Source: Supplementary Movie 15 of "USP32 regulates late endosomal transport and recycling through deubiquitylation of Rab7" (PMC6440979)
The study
The authors ask what the deubiquitylating enzyme USP32 does in the endosomal system of cultured human cells, and whether ubiquitin on the small GTPase Rab7 matters for late endosomes. They compare normal Rab7 with a mutant, with and without siRNA against USP32.

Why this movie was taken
It is the control-siRNA (siCtrl) condition for the mutant, so USP32 has not been depleted. Live MelJuSo human melanoma cells stably express GFP-Rab7-2KR (green), in which lysines 191 and 194 are replaced by arginine so that they cannot carry ubiquitin. Rab7 marks late endosomes. Lysotracker DeepRed (magenta) labels acidified compartments; overlap of the two colours looks pale or white. Single panel, a selected zoom from a larger confocal time-lapse, 5 s per frame; no clock is printed. The legend gives the scale bar as 10 µm, although the related still figure gives 5 µm for its zooms, so absolute size is somewhat unsure.

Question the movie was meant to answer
How do the membranes of endosomes carrying this Rab7 mutant change over time, and if buds or tubules appear, what becomes of them?

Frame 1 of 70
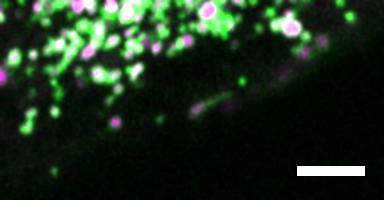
The vesicles here are late endosomes and lysosomes in the outer part of a living melanoma cell, packed toward the cell interior and sparse near its edge. In other work, GTP-bound Rab7 sits on the membrane through its lipid-modified C-terminal tail and recruits effectors: RILP, which couples endosomes to dynein, FYCO1, which couples them to kinesin, and retromer, which helps sort cargo into tubules for recycling. The two lysines replaced in Rab7-2KR lie in that tail, so the movie asks how membranes behave when Rab7 cannot be ubiquitylated there while USP32 is still present.

At this moment the mutant is clearly on membranes, so losing these lysines does not prevent recruitment. Most larger bodies carry both Rab7-2KR and Lysotracker, as expected of acidified late endosomes, and a few show a Rab7 rim around an acidic lumen. Small Rab7 vesicles with little Lysotracker, and acidic bodies with little Rab7, suggest a mixed population. Several endosomes are already elongated: near the cell edge, an acidic body bears a thin Rab7-2KR tail with little Lysotracker, and longer Rab7 profiles lie among the crowded vesicles. These may be tubules, or neighbouring vesicles unresolved from one another; only time will show whether they grow, retract or detach.

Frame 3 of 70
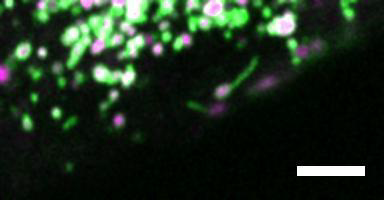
The endosome near the cell edge keeps its thin Rab7-2KR extension while it moves, so this is probably a true tubule rather than a chance alignment. The acidic body runs along the cell margin with its tail leading within the first 5 s, at roughly 0.4 µm/s if the scale bar is 5 µm, a jump suited to microtubule motors. It then nearly stops while the tail swings and straightens. The tail ends up somewhat longer. A small Rab7 vesicle ahead of it is no longer separate once the tail reaches that spot, so it may have fused or merely overlapped. Lysotracker stays in the body, leaving the tubule with little acidic lumen, perhaps because it is so narrow.

A second acidic body beside it now shows a thin Rab7 process pointing the opposite way. It may have grown within 5 s or moved into focus. A free Rab7 rod also appears farther off, but no scission was seen. Motor pulling probably draws out such tubules, though retromer-linked sorting is another possibility. Among the crowded vesicles, the thick elongated profile persists.

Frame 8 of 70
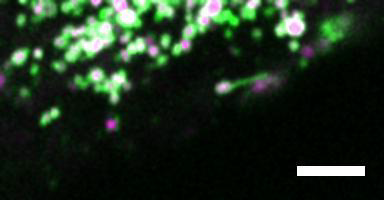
The endosome near the cell edge can withdraw and redeploy its Rab7-2KR tubule within seconds while its body stays almost in place. The tail bent but persisted for about 15 s, then disappeared as the body thickened and showed a short process on the opposite side. Within another 5 s a tail of similar length pointed along the cell margin. Membrane probably recoiled into the body when a motor let go, and was then pulled along another microtubule; a brief swing out of focus could look similar. No detached fragment is visible, so this favours a reversible tubule over scission. The neighbouring body's process was lost within 5 s, fate unresolved.

Deeper in the cell, a fine Rab7 process also appeared and shortened, and the thick elongated profile became shorter within its cluster. Two acidic endosomes came together but remain two-lobed, suggesting docking without complete fusion.

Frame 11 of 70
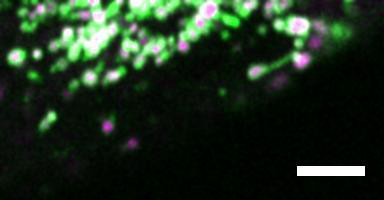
The tubule near the cell edge now joins two acidic bodies that travel together, so it is bearing or transmitting load. Its tip met a Lysotracker-rich body over the first 5–10 s; then the pair moved along the cell margin, tip end leading, with the trailing body covering most of its distance in the last 5 s. The Rab7-2KR tubule stayed straight and only slightly shortened. Probably a motor at the leading end is towing the rest, though both bodies could be moving on the same microtubule. Whether the tip has fused with the leading body, is merely tethered to it, or overlaps it is unresolved; a second, dim acidic body beside it also makes its identity uncertain. No scission is visible.

Deeper in the cell, a loose cluster reorganised: a thick Rab7 process appeared, then the group compacted, leaving a smaller elongated acidic endosome with a Rab7-rich, Lysotracker-poor end. Nearby vesicles probably moved inward, suggesting vesicle sorting or dispersal rather than wholesale fusion.

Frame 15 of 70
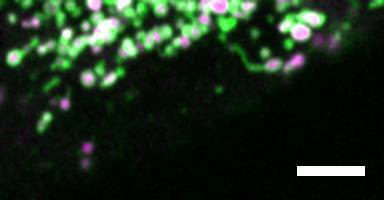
The endosome near the cell edge reverses the direction in which it deploys membrane, giving up the outward tubule and then sending a longer one toward the cell interior. Within the first 5 s its body closes up on the leading acidic body as the connecting tubule disappears, while a thin Rab7-2KR process projects beyond the pair. About 10 s later a straight tubule points back along the margin, and in the last 5 s it lengthens, bends sharply and reaches toward the Rab7 vesicles deeper in the cell. Its body slides back along the margin, toward the tubule's first segment, and parts from its neighbour, so the earlier "joining" was probably tethering or overlap rather than lasting fusion. The fast lengthening and bend suggest motor pulling along microtubules, possibly by dynein, with a switch between tracks. Lysotracker again stays in the body, and no scission is visible.

Deeper in the cell, the elongated acidic endosome's Rab7-rich end rounds into a bead that remains in contact: either a constricting bud or a docked vesicle.

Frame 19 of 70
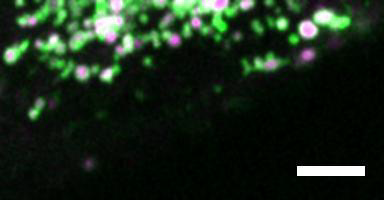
The endosome near the cell edge abandons its single long tubule and reshapes itself with several short ones. Within 5 s the Rab7-2KR tubule recoils into a hook beside the body; by 10 s a straight process points a new way, with a shorter one beside it. Over the last 10 s the body holds a forked, beaded inner end and a thin outer process. Motors on several tracks are probably pulling competing membrane arms, though docked small vesicles could contribute. Neither the recoil nor the beading yields a clearly traceable detached fragment.

Deeper in the cell, a strongly acidic, Rab7-poor body runs inward, fastest in the first 5 s. It passes a round endosome without fusing and probably reaches the large cluster. A faint process pointed along its route beforehand, consistent with dynein pulling from the front. The Rab7-rich bead beside the elongated acidic endosome separates by a clear gap at 10–15 s and touches it again by 20 s, so it is more likely a docking vesicle than a constricting bud. Elsewhere a large acidic endosome meets a free Rab7 rod and bears it as a thick process pointing inward, again perhaps by docking. In the outer cluster, another acidic endosome develops a Rab7-rich, Lysotracker-poor end toward the margin: a forming bud or an adjoining vesicle.

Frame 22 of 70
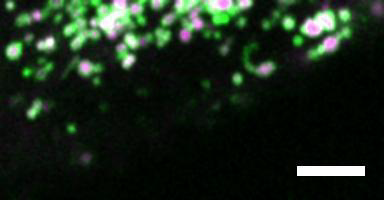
The endosome near the cell edge again converts its forked shape into one long Rab7-2KR tubule. Over the first 10 s the inner arms give way to a process that lengthens and bends toward the interior; in the last 5 s it curls into a hook still attached to the body, as if tip tension was lost. A bead beside the body is no longer there as a small Rab7 vesicle, faintly acidic, appears nearby. This could be release, undocking or entry into focus; no neck was seen breaking.

Deeper in the cell, a Lysotracker-poor Rab7 vesicle runs outward at a steady pace, probably on kinesin, though its origin is unclear. The elongated acidic endosome instead moves inward in the last 5 s, in the direction its Rab7-rich end had pointed, as dynein pulling there could produce. It stops against a Rab7 patch on its inner neighbour, where the two Rab7 signals can no longer be told apart.

Along the margin, an acidic body previously poor in Rab7 acquires Rab7-rich ends, by budding or vesicle docking, while two larger endosomes touch but stay distinct.

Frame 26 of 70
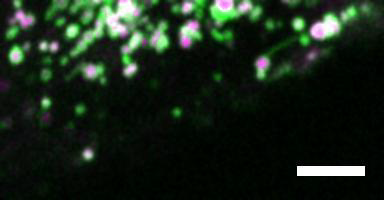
The endosome near the cell edge re-extends its hooked tubule and this time holds it out. Within 5 s the Rab7-2KR tubule reaches a small Rab7 vesicle already lying beside the large acidic pair; over the next 5 s it straightens and then spans that gap for at least 10 s more. The lasting, straight span suggests sustained tension from a motor or a tethered tip; fusion with the vesicle remains unproven. The small, faintly acidic vesicle seen nearby earlier now docks on the body and stays, so interaction between separate vesicles can mimic a bud.

Farther along the margin, the endosome with Rab7-rich ends dims and separates into an acidic part and a Rab7 streak: stretching or scission are possible, but defocus prevents a verdict.

Deeper in the cell, a two-lobed acidic pair in the outer cluster comes apart in the last 5 s, while the pair nearer the edge has already separated by 15 s as one partner dims. A round endosome bears a fine, straight Rab7 process, fainter at 10 s but still there at 20 s, so a thin tubule can also be held nearly still. A beaded Rab7 profile lengthens outward from the cluster, either a pulled tubule or vesicles lining up on a microtubule. Closer to the edge, a free Rab7 vesicle probably reverses along its own path, as expected when opposing motors alternate.

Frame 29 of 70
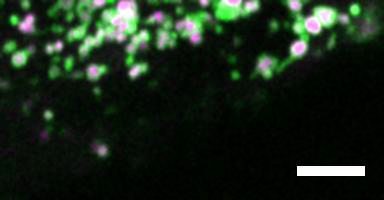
Tubule deployment passes from one endosome to another near the cell edge. Within 5 s the long Rab7-2KR tubule lets go of the small vesicle and shortens toward its own body, so that sustained contact was not a lasting fusion. By 10 s a neighbouring strongly acidic body carries a tubule pointing back at the first endosome; over the last 5 s this body travels toward it, tubule leading, until the tip lies close by. Motor pulling at the tip is likely, though transfer of the first tubule to the newcomer cannot be excluded. The newcomer is probably the dim margin endosome moving into focus, which would weaken the earlier suggestion of scission.

A free Rab7 vesicle poor in Lysotracker runs steadily along the margin toward these endosomes, confirming its reversal and directed transport. Deeper in the cell, the Rab7 rod between two acidic endosomes dims where it meets the lower one at 5 s, spans the gap at 10 s and dims again at 15 s, more like intermittent contact than a fixed bridge. The lower endosome also gains a Rab7-rich end on its far side within 5 s and keeps it.

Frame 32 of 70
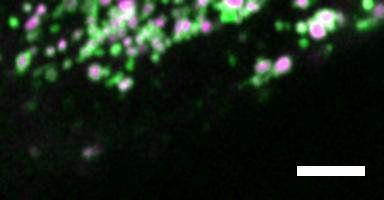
The elongated acidic endosome deeper in the cell now loses contact with Rab7-rich membrane on two sides. Its recently gained Rab7-rich end is still attached after 5 s, with only a slight constriction; over the next 5 s the body moves outward without it, and a Rab7 streak lies on the side where it had been. Scission by pulling in opposite directions or undocking would fit, but no neck was seen breaking and the streak may be another vesicle. In the same step a clear gap opens between the body and the Rab7 rod, which stays with the upper endosome, so the earlier "connection" was probably contact rather than a continuous bridge. By 15 s the body has a Lysotracker-poor Rab7 process on its opposite side, either a new tubule or vesicles newly in contact.

Near the cell edge, the newcomer reaches the first endosome within 5 s and stops beside it. Rab7-2KR membrane marks their contact while the acidic lumens stay separate, suggesting tethering without complete fusion. An outward process beside the pair retracts or leaves focus between 5 and 10 s, and by 15 s a fine one is out again, running past the small docked vesicle.

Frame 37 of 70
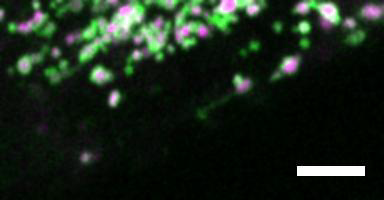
The system now gives its strongest hint of membrane release. Within 5 s the Lysotracker-poor Rab7-2KR process on the elongated acidic endosome comes away as a free rod of similar length, farther out in the cytoplasm. Scission would fit, but no neck was seen breaking and a docked tubular vesicle could simply have let go. At 10 s there are two free rods, one much farther out; at 15 s only one, turned and nearer the cluster, so identities and directions are uncertain. All have gone by 20 s, through transport, fusion or defocus. In the cluster, another endosome extends a Rab7 tail that is gone within 5 s, fate unclear.

Near the cell edge, the pair briefly sends tubules both ways at 10 s: a long one reaching a Rab7 vesicle on the inner side and a shorter one outward. The inner tubule is gone by 15 s while its target stays put, another transient contact. The paired acidic bodies then part, confirming tethering without fusion. One sends out a long, bead-tipped tubule by 15 s and then follows it along the margin, while the other keeps a short process facing back. This order suggests a motor at the tip pulls membrane first and cargo after. The small docked vesicle travels along but shifts around the body, so it is probably separate from the tubule.

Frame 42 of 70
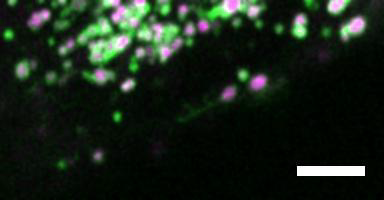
The endosome near the cell edge holds its long Rab7-2KR tubule under tension for the full 25 s, its most sustained extension so far. The tubule lengthens and straightens over the first 10 s while the acidic body follows, fastest in the first 5 s; then both nearly stall and the tubule persists, so extension need not end in recoil or scission. The small companion vesicle is left almost in place and is clearly separate by 15 s, supporting docking rather than a bud. The second acidic body keeps a process aimed at the first, then accelerates toward it over the last 10 s as the process becomes indistinct, again consistent with motor pulling ahead of the cargo.

Deeper in the cell, a round endosome's thick Rab7 rim gives way to flanking processes in the last 10 s, through membrane redistribution or vesicle exchange. The elongated endosome turns and moves inward. A free Rab7 vesicle appears by 10 s and probably makes one inward run before pausing; a second appears by 20 s, origin unknown.

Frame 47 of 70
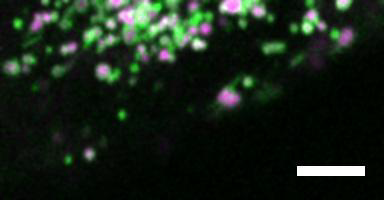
The endosome near the cell edge redirects its Rab7-2KR tubule from the margin to the interior and draws it out nearly as far as before. The outward tubule shortens and hooks inward within 5 s, rises more steeply by 10 s, and by 15 s reaches almost to the inner vesicles, about 5 µm long if the scale bar is 5 µm. Its body barely moves, so membrane is probably being pulled inward, perhaps by dynein, against an anchored endosome. The second acidic body meets the first as the tubule peaks. The tubule then shortens, probably by recoil, and by 25 s only a short Rab7 stub is seen on the pair, pointing another way. A thick Rab7 rod appears nearby during shortening, but a cluster endosome loses a process at the same time, so its origin is unclear.

Deeper in the cell, the elongated acidic endosome moves inward behind a Rab7 process and enters the cluster within 10 s. One flanking process of the round endosome comes away as a free rod by 10 s, another scission candidate, though undocking is possible; the other remains and becomes curved.

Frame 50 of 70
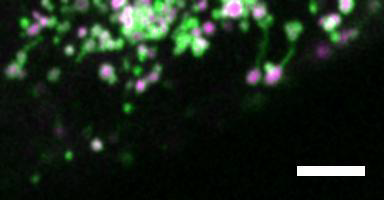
The two acidic endosomes near the cell edge separate, and each deploys its own Rab7-2KR tubule inward, so their meeting was again tethering without lasting fusion. The pair moves along the margin, fastest in the first 5 s, as one fine tubule re-extends past the thick Rab7 rod, in the direction the short stub had pointed. By 10 s the bodies part and the second sends out a straight process, which by 15 s meets a Rab7 vesicle, probably the rod moved inward and rounded. That vesicle tapers toward the contact, as if its membrane were under tension; tip fusion, tethering, or a shared membrane tube are all possible. The first tubule also ends at Rab7 vesicles, and both lumens stay in the bodies. The companion vesicle redocks on the second body.

Deeper in the cell, the round endosome's curved process shortens by 10 s as a free rod appears farther out, then vanishes: possible scission, but unproven. An acidic endosome also probably runs outward from the cluster, mostly within 5 s.

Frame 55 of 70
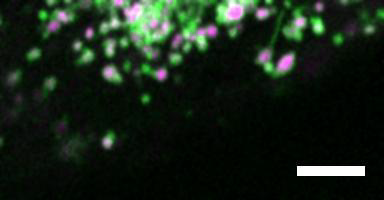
The endosome near the cell edge keeps probing inward with its Rab7-2KR tubule, while its neighbour loses its own within 5 s. As that tubule disappears, the neighbour's body shifts outward and the Rab7 vesicle it had met lies farther inward, as expected if tension was released. Their contact was therefore transient, though recoil and a break at the tip look alike here. The surviving tubule shortens by 10 s, lengthens by 15 s, ends freely at 20 s and re-extends by 25 s, while its body moves far less: probably motors repeatedly letting go and re-engaging.

The neighbour then stretches along the margin and creeps inward. Its companion vesicle separates, then ends up between the two bodies, joined to the neighbour by a curved Rab7 bridge, through redocking or a new process.

In the outer cytoplasm, a dim acidic endosome extends a Rab7 rod that lengthens until 15 s; both then fade, probably by defocus, hiding its fate. A compact Rab7-rich cluster deeper in loosens into separate vesicles, favouring dispersal over fusion.

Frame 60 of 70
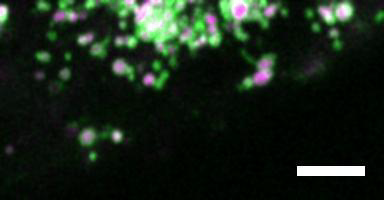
The endosome near the cell edge keeps changing where its Rab7-2KR tubule points. The tubule hooks within 5 s and bends sideways by 10 s, when a thick process also appears on the opposite side of the body; by 15 s both are gone, leaving an elongated Rab7 vesicle nearby, whose origin is unclear. A long, bent tubule reaches inner vesicles at 20 s, but a short one points elsewhere by 25 s, probably as motors release and new tracks are engaged. The neighbour's Rab7 bridge splits into two beads and reconnects within 5 s, supporting transient contact with its companion vesicle. The neighbour then closes on the first body, their lumens still distinct.

Deeper in the cell, an acidic body moves outward, trailing a Rab7 process, to a nearly stationary Rab7 vesicle; by 15 s the vesicle is no longer separate from a curved Rab7 profile beside the body, through fusion or docking.

In the outer cytoplasm, a dim endosome sharpens by 20 s, supporting earlier defocus, with a Rab7 process reaching a second acidic endosome. That link looks beaded by 25 s, with no proven scission.

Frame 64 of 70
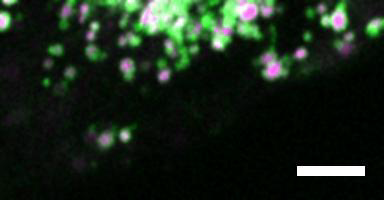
The endosome near the cell edge makes another inward contact with its Rab7-2KR tubule and again lets go. The tubule lengthens within 5 s, swings by 10 s onto an acidic, Rab7-rich endosome at the margin of the inner cluster, and stays straight there to 15 s, as if under tension. By 20 s that span is gone and a fine process points inward along a different path: tip release followed by new motor capture is likely, though a break cannot be excluded. The target's lumen stays separate and barely moves, favouring tethering over fusion. An acidic body probably shuttles toward its inner neighbours, then reverses in the last 5 s to stop beside the pair.

Deeper in the cell, the curved Rab7 profile leaves its acidic body by 10 s, moves inward, lengthens and joins the cluster. It is thus a separable carrier, either undocked or cut off, which weakens lasting fusion.

In the outer cytoplasm, the beaded link disappears as the two endosomes draw closer; the smaller one repeatedly extends a process away from its partner.

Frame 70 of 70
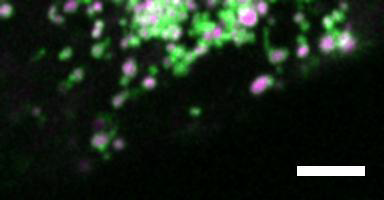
The paired endosomes near the cell edge part, supporting tethering without fusion. The brighter acidic body moves outward along the margin behind a Rab7-2KR process, starting slowly and moving fastest between 5 and 10 s. By 15 s the process lies on its inner side and the outward run has stopped, probably because different motors engage. Its partner keeps a long inward tubule, which shortens at 20 s and is long again by 25 s. A small acidic body comes between them at 15 s, then backs away.

In the outer cytoplasm, the smaller endosome loses its process within 5 s as a free Rab7 vesicle appears beyond it, another scission candidate without a visible break. Its partner extends a tubule that grows, shortens and regrows before it is short and dim at 30 s. An elongated acidic endosome appears nearby at 20 s with a Rab7 tail, and by 30 s a thin Rab7 line seems to join it to a deeper acidic body. A separate Rab7 vesicle probably runs outward.

Overall, Rab7-2KR endosomes readily form tubules, which mostly retract or redeploy; release is plausible but unproven. This movie alone cannot show how ubiquitin loss changes that balance.

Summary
Late endosomes and lysosomes in this melanoma cell are acidified bodies that microtubule motors probably move and stretch. Rab7-2KR marks their outer membrane and the thin tubules they extend, while Lysotracker stays mainly in the bodies. In other work, GTP-bound Rab7 recruits RILP, FYCO1 and retromer, linking endosomes to motors and sorting (PMC6331085, PMC5105194).

From the first frame, the mutant is on membranes and an endosome near the cell edge carries a tubule. That endosome repeatedly withdrew and redeployed it, sending it inward by 70 s, holding it outward at about 180–205 s, and drawing it inward near 220 s to almost the same length. By 245 s, two neighbouring endosomes each held an inward tubule; one tubule was still present at 345 s. Acidic bodies met and parted repeatedly, at about 155–180 s and again by the end, without lasting fusion. Deeper in the cell, Rab7-rich ends and processes left their bodies at about 150–160 s and again near 215 s, and free rods appeared, while vesicles clustered and dispersed. The smallest vesicles match those in the paper's other movies if the scale bar is 5 µm; the longest tubules are then about 5 µm, and fast runs reach roughly 0.4–0.7 µm/s, as expected of motors.

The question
Partly answered. Rab7-2KR endosomes remodel within seconds, readily forming tubules and bud-like ends. Most tubules whose fate could be followed shortened, swung, recoiled or extended again; some contacted vesicles and let go (frames 8, 15, 22–29, 34, 42–50, 55–70). Release remains plausible: a Rab7-rich end was lost by frame 31, a process came away as a free rod by frame 33, and free rods or vesicles appeared around frames 44, 49 and 65. No neck was seen breaking, one bead that looked like a bud parted and touched again (frames 17–19), and undocking, defocus and 5 s sampling leave other explanations. Much of the evidence comes from a few endosomes near the cell edge of one cell. Companion zooms show short-lived tubules with normal Rab7 too, and one very long tubule visible through much of the mutant movie with USP32 depleted. One field per condition cannot measure the mutation's effect.

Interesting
Tubules often extended before their acidic bodies followed (frames 29, 37, 42). This could mean motors gather on a narrow membrane domain and tow the cargo; in COS-7 cells, lysosomal tubules were inhibited by nocodazole and taxol (PMC10203878). I am moderately confident; faster imaging with labelled microtubules, plus nocodazole or acute dynein and kinesin inhibition, would test it.

Acidic endosomes stayed together for tens of seconds, then parted (frames 30–35, 45–50, 60–66). Tethering without full fusion seems likely, but brief kiss-and-run exchange would look similar. Loading separate endosome populations with different fluorescent dextrans would reveal content mixing; depleting HOPS subunits would test tether dependence.

Tubules carried Rab7-2KR but little Lysotracker, and one met a tapered Rab7 vesicle (frame 50). They could be sorting domains, or simply too narrow to hold visible dye; the taper hints at tension or a membrane bridge. My confidence in sorting is low. Imaging VPS35 and recycling cargo, using a ratiometric pH probe, and correlative electron microscopy could separate these.

